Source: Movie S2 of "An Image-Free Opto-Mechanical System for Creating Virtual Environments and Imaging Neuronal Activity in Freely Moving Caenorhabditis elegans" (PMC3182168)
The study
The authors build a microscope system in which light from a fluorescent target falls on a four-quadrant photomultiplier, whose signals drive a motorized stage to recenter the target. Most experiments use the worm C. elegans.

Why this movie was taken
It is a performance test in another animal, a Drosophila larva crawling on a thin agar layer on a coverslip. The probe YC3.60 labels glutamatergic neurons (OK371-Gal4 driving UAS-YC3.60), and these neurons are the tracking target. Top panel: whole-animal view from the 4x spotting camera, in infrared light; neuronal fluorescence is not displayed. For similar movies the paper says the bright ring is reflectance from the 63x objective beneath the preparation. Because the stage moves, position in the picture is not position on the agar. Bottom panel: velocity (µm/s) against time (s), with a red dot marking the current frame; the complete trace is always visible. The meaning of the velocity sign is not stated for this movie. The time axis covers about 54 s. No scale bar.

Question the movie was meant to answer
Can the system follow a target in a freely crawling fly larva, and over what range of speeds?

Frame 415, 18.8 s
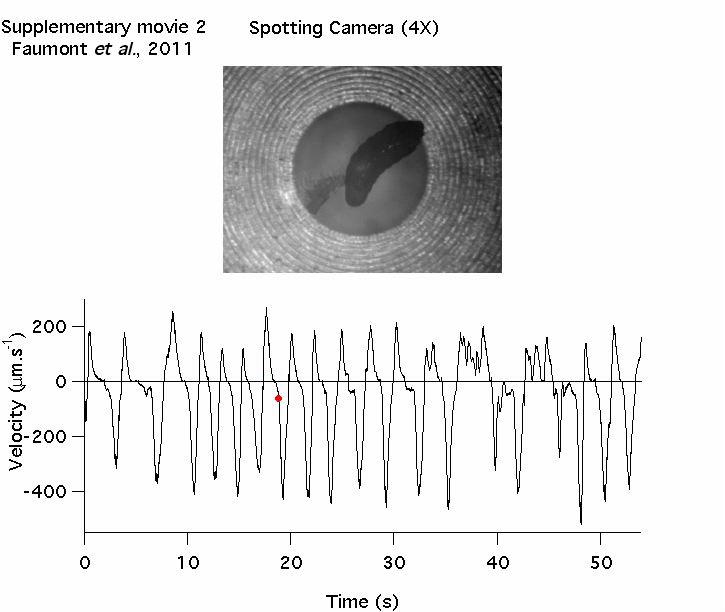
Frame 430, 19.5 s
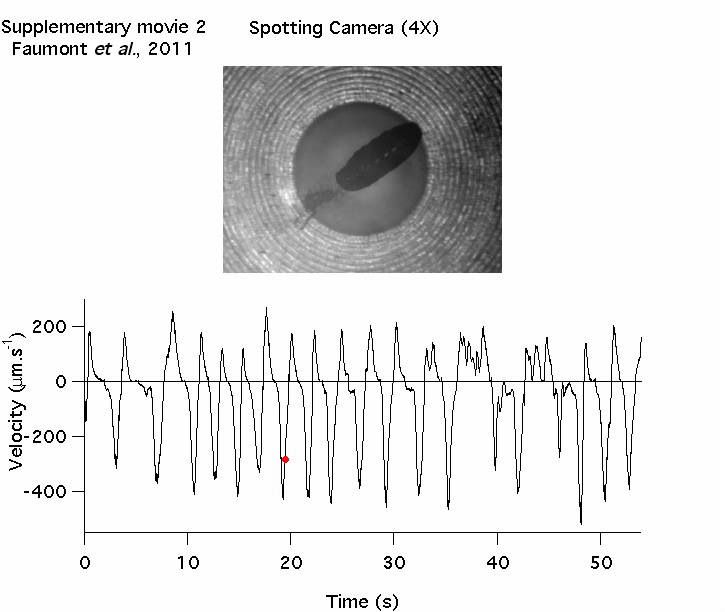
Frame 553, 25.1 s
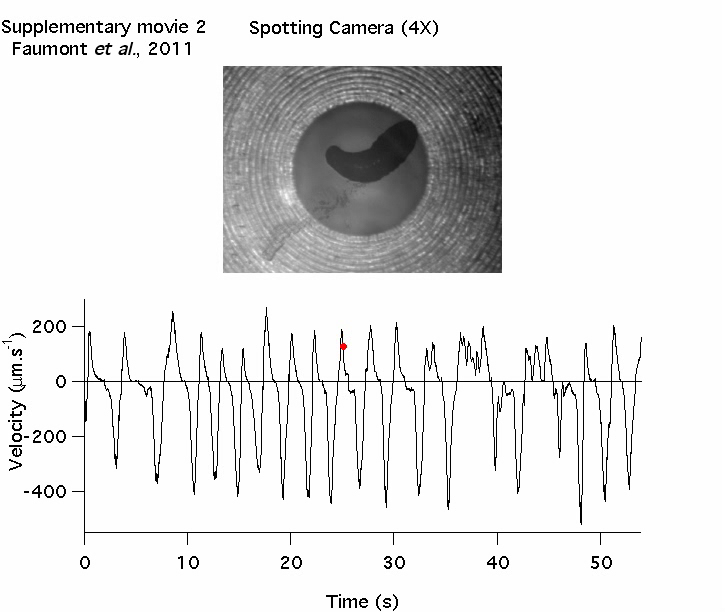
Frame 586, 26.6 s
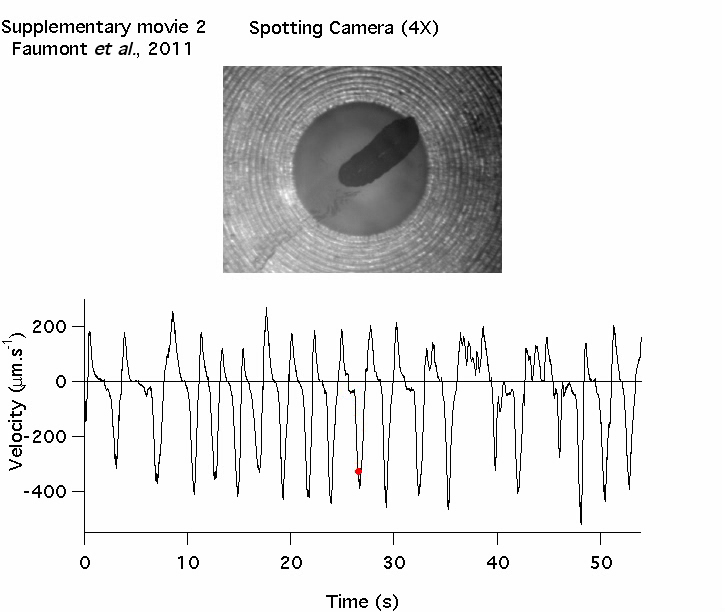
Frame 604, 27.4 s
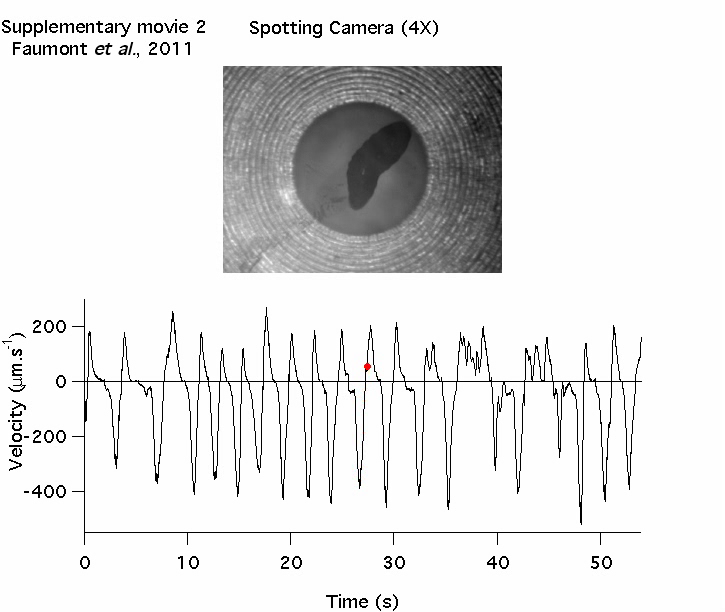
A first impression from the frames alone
The trailing head sweeps to strictly alternating sides, one side per backward stride, for about eight strides. Seen: call the first sweep's side A and the other B. Bends after successive surges read A (17.5-18.8 s), mild B (20.0 s), A (22.3-23.1 s), B (24.7-26.2 s), A (27.4 s), B (30.1-30.8 s), A (33.1-33.9 s), B (36.0-38.5 s). The switch falls in the surge each time. The notes say only that the bend sometimes switches sides and call the stride near 20 s straight, but that frame shows a shallow opposite curve. The run breaks after the deep reach: the weak 39.8 s surge leaves the B curve in place, and the next full surge (42 s) is followed by A. Established: larval head casts come from one-sided contraction of anterior segments, and casts are not normally described as locked one per stride to alternating sides. Inference: each contraction wave may reset the bent side and favour the other, through left-right mutual inhibition with rebound or stretch feedback from the previously lengthened side. The result would be a two-stride undulating backward gait. A short run of eight, one bend being shallow, could still be chance.

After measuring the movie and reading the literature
Backing-up fly larva swings head to alternating sides
In one fly larva crawling backward, the trailing head end bent to opposite sides after eight strides in a row, but outside that stretch the side changed no more often than chance could explain.

The tests that would settle this claim cannot be run here: there is one larva, one movie, no light-off period and no muscle or neuron signal. One test that could be run came out against a general rule: outside the chosen stretch the head changed side in 5 of 10 transitions once a near-straight bend is dropped, or 7 of 11 literally.

Within the stretch the observation holds. The larva crawls backward: debris is left behind at lower left, the tracked neurons sit toward the trailing end, and a width change travels from that end to the leading end. I fitted a midline in every kept frame. After eight successive surges the bends were +43, -25, +47, -66, +27, -54, +35 and -65 degrees, so 7 of 7 transitions switch side. The shallow bend at 20 s is real.

Over the movie, 14 of 18 transitions switch (p=0.015), falling to 12 of 17 (p=0.07) without the near-straight bend; that choice matters. Runs as long as those seen have coin probabilities of 0.0009 to 0.022 depending on scoring. Three full surges, at 3.1, 48.2 and 50.5 s, kept the side. Two partial surges also changed nothing.

The timing is firm: 12 of 12 clear side changes lie within 0.3 s of a surge peak, and after the deepest bend the side was held 6.9 s until the next full surge. That argues against a free-running oscillator, but not against a coin flipped at every stride.

Most of this is ordinary. Successive head casts usually alternate (PMC5507455, the nearest paper). Forward larvae swing left and right, but out of step with their strides (PMC5117870), and forward strides gate bending (PMC13480992). Blue light on the head evokes backward crawling (PMC7605633). The Methods give 436 nm light through the objective for calcium imaging, so the rig may have driven the retreat; that is inference. What is left as new is a bout of eight backward strides, in one larva, with casts tied one to one to strides. Left-right inhibition, stretch rebound and passive recoil cannot be told apart from a silhouette.

The source paper uses the movie for tracking speed and does not mention bends in the passages read; Figs 1 and S1 show no fly. The decisive test is to score bend side per backward stride in many larvae, with and without blue light on the head.

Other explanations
1) Each stride resets the head and the new side is a coin flip; the run of eight was picked out (about 30%). For: 5 of 10 switches outside the window; three full surges without a switch; permutation p=0.095 with the null bend dropped. Phase locking does not argue against it, since any reset during a surge gives that. Against: runs of 7-12 have coin probability 0.0009-0.022 depending on scoring.
2) Passive mechanics: rebound or buckling to the other side (about 8%). For: crossing occurs in the surge; a model without neural drive of bending gives backward peristalsis and turning (PMC6636753). Against: large bends grow after the surge and are held. Needs muscle or force data.
3) Free-running lateral oscillator with half-period near the stride (about 6%). For: reported forward oscillation about 0.3 Hz, near 0.2 Hz here. Against: in the 35.3 s bend the side was held 6.9 s until the next full surge; crossings lock to surges.
4) Tracking or segmentation artefact (about 1%). Against: visible in raw frames; same side in three bend definitions except the near-zero 10.5 s bend.

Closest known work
Nearest: PMC5507455 (opened at passages): head-cast direction usually alternates as a larva keeps casting, in light avoidance. Same: alternation. Left as new: casts tied one to one to backward strides, seen in one larva.
PMC5117870 (opened at passages): left-right oscillation in forward chemotaxis, about 0.3 Hz, decoupled from peristalsis at about 1.1 Hz. Differs: forward, not stride-locked.
PMC13480992 (opened at passages): forward stride phase gates bending; backward crawling not modelled.
PMC7605633 (opened at passages): blue light evokes backward crawling; ethograms score 'bending with backward locomotion'. No side sequence in passages read.
PMC3156121 (opened at passages): peristalsis and head sweeps as alternating programs in forward crawling.
PMC6636753 (opened at passages): mechanical model of backward peristalsis and turning.
PMC6097840 (opened at passages): MDN-driven backward crawling; no alternating bends in passages read.
Ten searches returned no title or abstract on side alternation per backward stride.

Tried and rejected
Fixed-threshold segmentation leaked along the objective ring; replaced. A longer run of 12 switches from 7 s was considered; not kept, because dropping the -2 deg bend at 10.5 s breaks it. Peak speed as a test of a full surge failed: the 39.9 s surge (-324 um/s) matches that at 16.9 s (-326); displacement separates the two partial surges, but this split was made after seeing the data. Sizes of successive bends were not related (r=0.13 of absolute values). The phase test cannot separate alternation from coin-flip resets. Tests needed but impossible here: more larvae, light on/off, forward-crawling control, one-sided muscle or motor neuron signals.

